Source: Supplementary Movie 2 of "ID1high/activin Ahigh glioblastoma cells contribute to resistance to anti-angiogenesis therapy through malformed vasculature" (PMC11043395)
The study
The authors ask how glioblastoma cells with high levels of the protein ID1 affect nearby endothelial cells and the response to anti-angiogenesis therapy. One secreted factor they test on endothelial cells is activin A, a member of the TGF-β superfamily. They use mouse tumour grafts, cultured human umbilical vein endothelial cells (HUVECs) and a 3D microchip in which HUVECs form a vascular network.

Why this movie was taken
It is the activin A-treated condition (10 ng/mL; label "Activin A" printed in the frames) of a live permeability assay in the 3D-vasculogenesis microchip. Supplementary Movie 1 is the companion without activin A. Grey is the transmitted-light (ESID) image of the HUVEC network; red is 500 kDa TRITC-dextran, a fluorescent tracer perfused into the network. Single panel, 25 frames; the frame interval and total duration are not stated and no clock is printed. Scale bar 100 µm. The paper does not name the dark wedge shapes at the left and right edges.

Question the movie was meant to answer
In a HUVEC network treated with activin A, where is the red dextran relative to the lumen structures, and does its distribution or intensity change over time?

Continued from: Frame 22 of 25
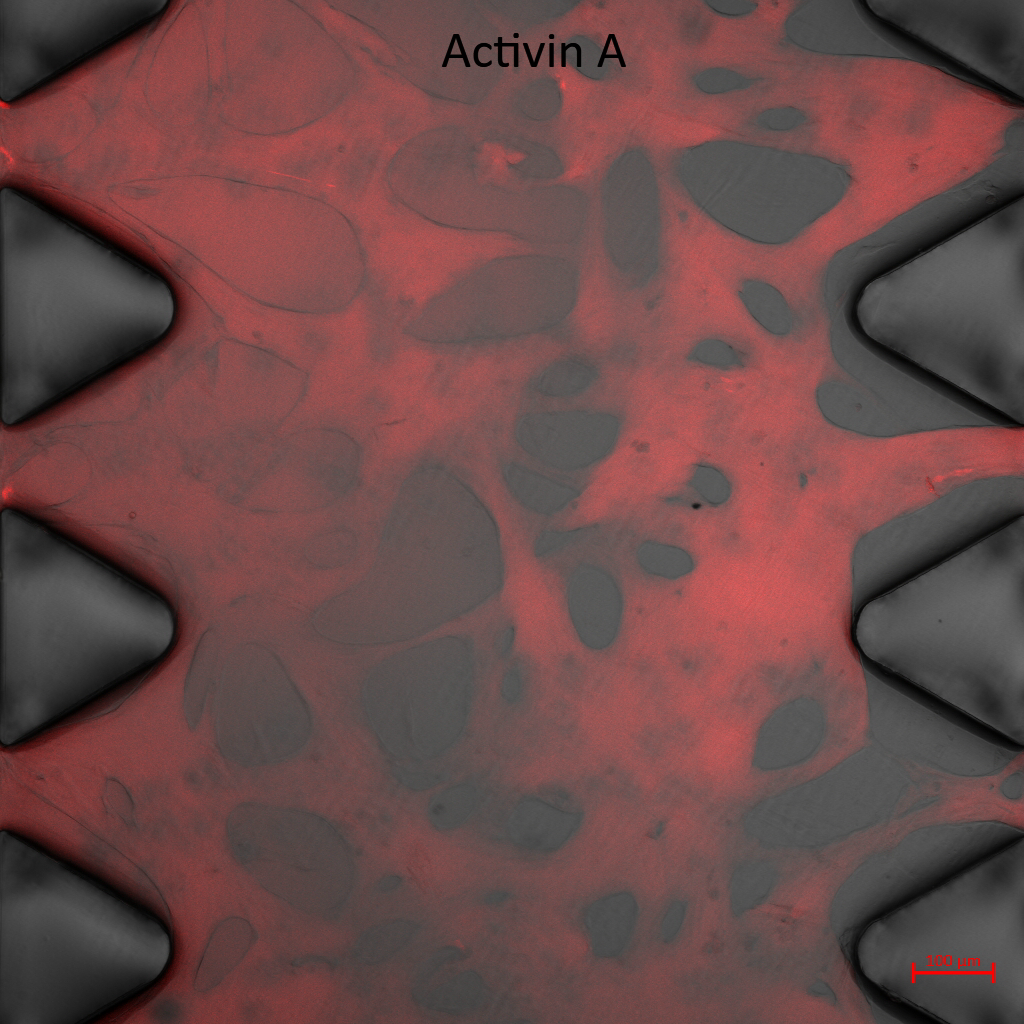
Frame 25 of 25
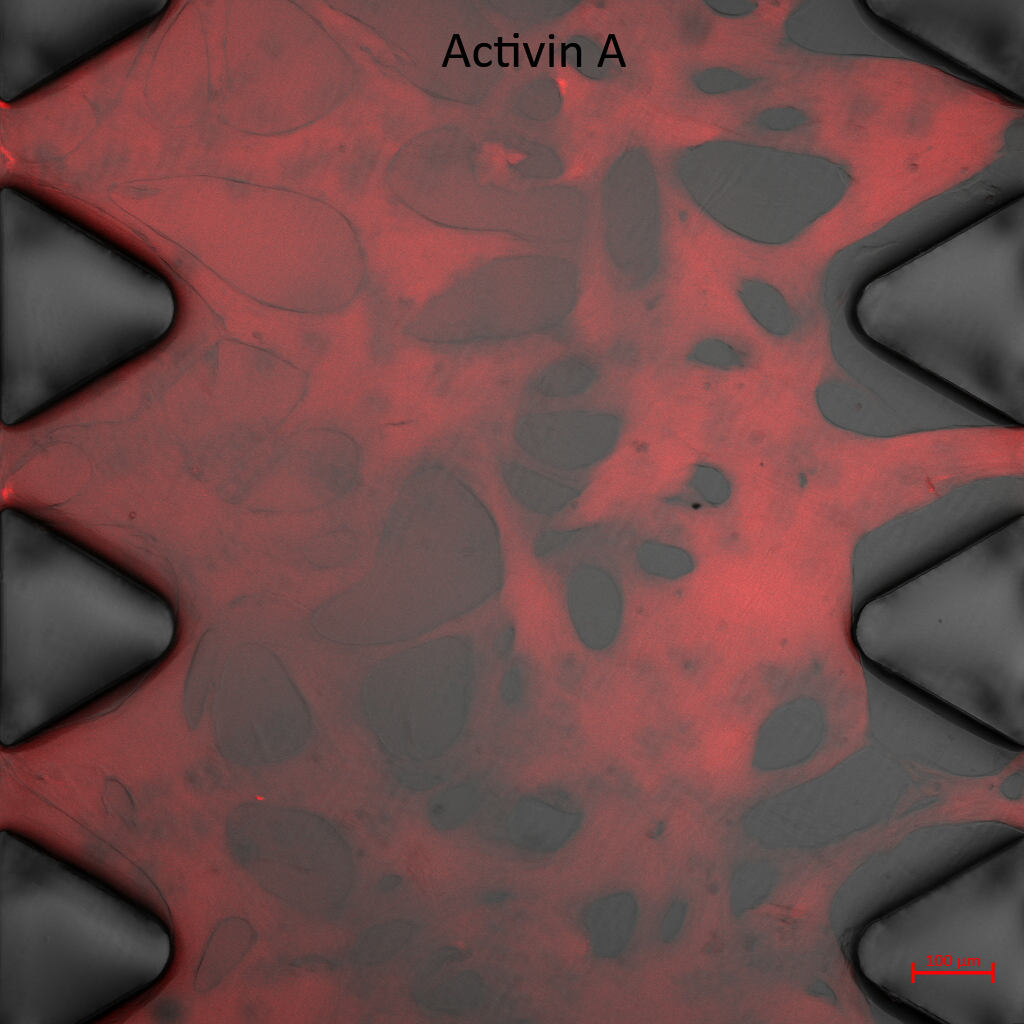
The endothelium ends the movie with a regional leak that is still growing slowly. The already breached islands keep gaining dextran: the comma-shaped island's body is more evenly tinted and the leaf-shaped one has deepened. The teardrop also keeps brightening, about in step with the lumens; its body is now as bright as the vessels beside it or brighter, while its rounded end still lags. Its gain probably follows the rising tracer supply rather than a further loss of barrier.

The island below the comma's tail has a clearer tint, strongest toward the post, so slow entry there is more likely than overlying haze. The tall oval is now clearly tinted, still graded away from the curved island, and the small stacked islands beyond it have a slight tint.

Islands near the opposite posts remain almost dark beside the brightest lumen, so their endothelium still holds the tracer. Vessel outlines have stayed fixed to within about 2 µm, pointing to openings too small to see, or poor sealing near the left posts, rather than vessel collapse. Bright streaks in two lumens have cleared, suggesting continued flow. This movie alone cannot say whether activin A loosened the junctions.

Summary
HUVECs line wide, connected lumens around islands that are probably gel, and their junctions should hold 500 kDa dextran inside. The frame interval is not given, so times are frame numbers. At frame 1 the network is perfused and most islands are dark, but tracer already occupies the tapered end of the teardrop-shaped island by the upper left post. Its front moves about 100 µm by frame 4, then slows, and first reaches the rounded end around frame 7. Lumens brighten fast until about frame 12 and more slowly to frame 25, so loading overlaps with leakage throughout. The leak works inward in several islands at once: the island below the teardrop by frame 7, the left lobe of the curved upper central one by frame 10, the leaf-shaped one and the comma-shaped tail by frame 13, the comma's body by frame 19 and the tall oval by frame 22. Most islands fill from the side facing the left posts. Islands near the opposite posts stay almost dark to frame 25. Endothelial outlines never visibly retract, so entry is probably through unresolved openings or poorly sealed gel edges, followed by slow transport through gel.

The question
Dextran starts almost entirely within the lumens (frame 1) and later also occupies many islands on the left and in the upper centre (frames 7, 13, 19 and 25). Both its distribution and intensity change: lumens brighten throughout, fast then slowly, while breached islands fill progressively. Retention persists around islands near the opposite posts. The movie answers this clearly for the large islands, and less surely for the faintly tinted small stacked ones. In the untreated companion most islands stay nearly dark to its last frame, with clear tint in only a few islands toward its left posts, so the treated network looks leakier. That comparison is one chip each, and the companion's lumens reach only about half the displayed brightness, with tracer arriving late in its left post gaps. Cause therefore needs replicate chips, equal tracer delivery and island intensity normalised to lumen.

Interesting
1. The leak is one-sided. Gel toward the left posts fills, while gel beside the opposite posts stays dark next to brighter lumens. The teardrop's gel is brighter than its flanking vessel by frame 4, so some tracer may enter straight from the side channel through a poorly sealed edge. Pressure differences or uneven activin A exposure could also explain the pattern. I am confident of the pattern, not the cause. Swapping inlets and staining VE-cadherin would help separate these.

2. Neighbouring islands behave differently: the curved and leaf-shaped islands fill early, the tall oval late, and the small stacked ones nearby only slightly. Gel may be divided into separate compartments, or junction strength may vary locally. I am fairly confident of the difference. Confocal stacks and photobleaching within islands would test gel connections; junction staining would test the walls.

3. Bright tracer deposits build up at the upper left post gap from the first frames and at the next gap from about frame 19, and one lodges in a gap between the opposite posts from frame 12 onward, beside gel that stays dark. A bright patch also persists within the curved island, but tracer there enters from the far wall, so the patch is probably a small vessel. The deposits could be trapped aggregates, or tracer bound or taken up by cells. Confidence in their nature is low. Filtered dextran, a washout and endosome markers would distinguish these.

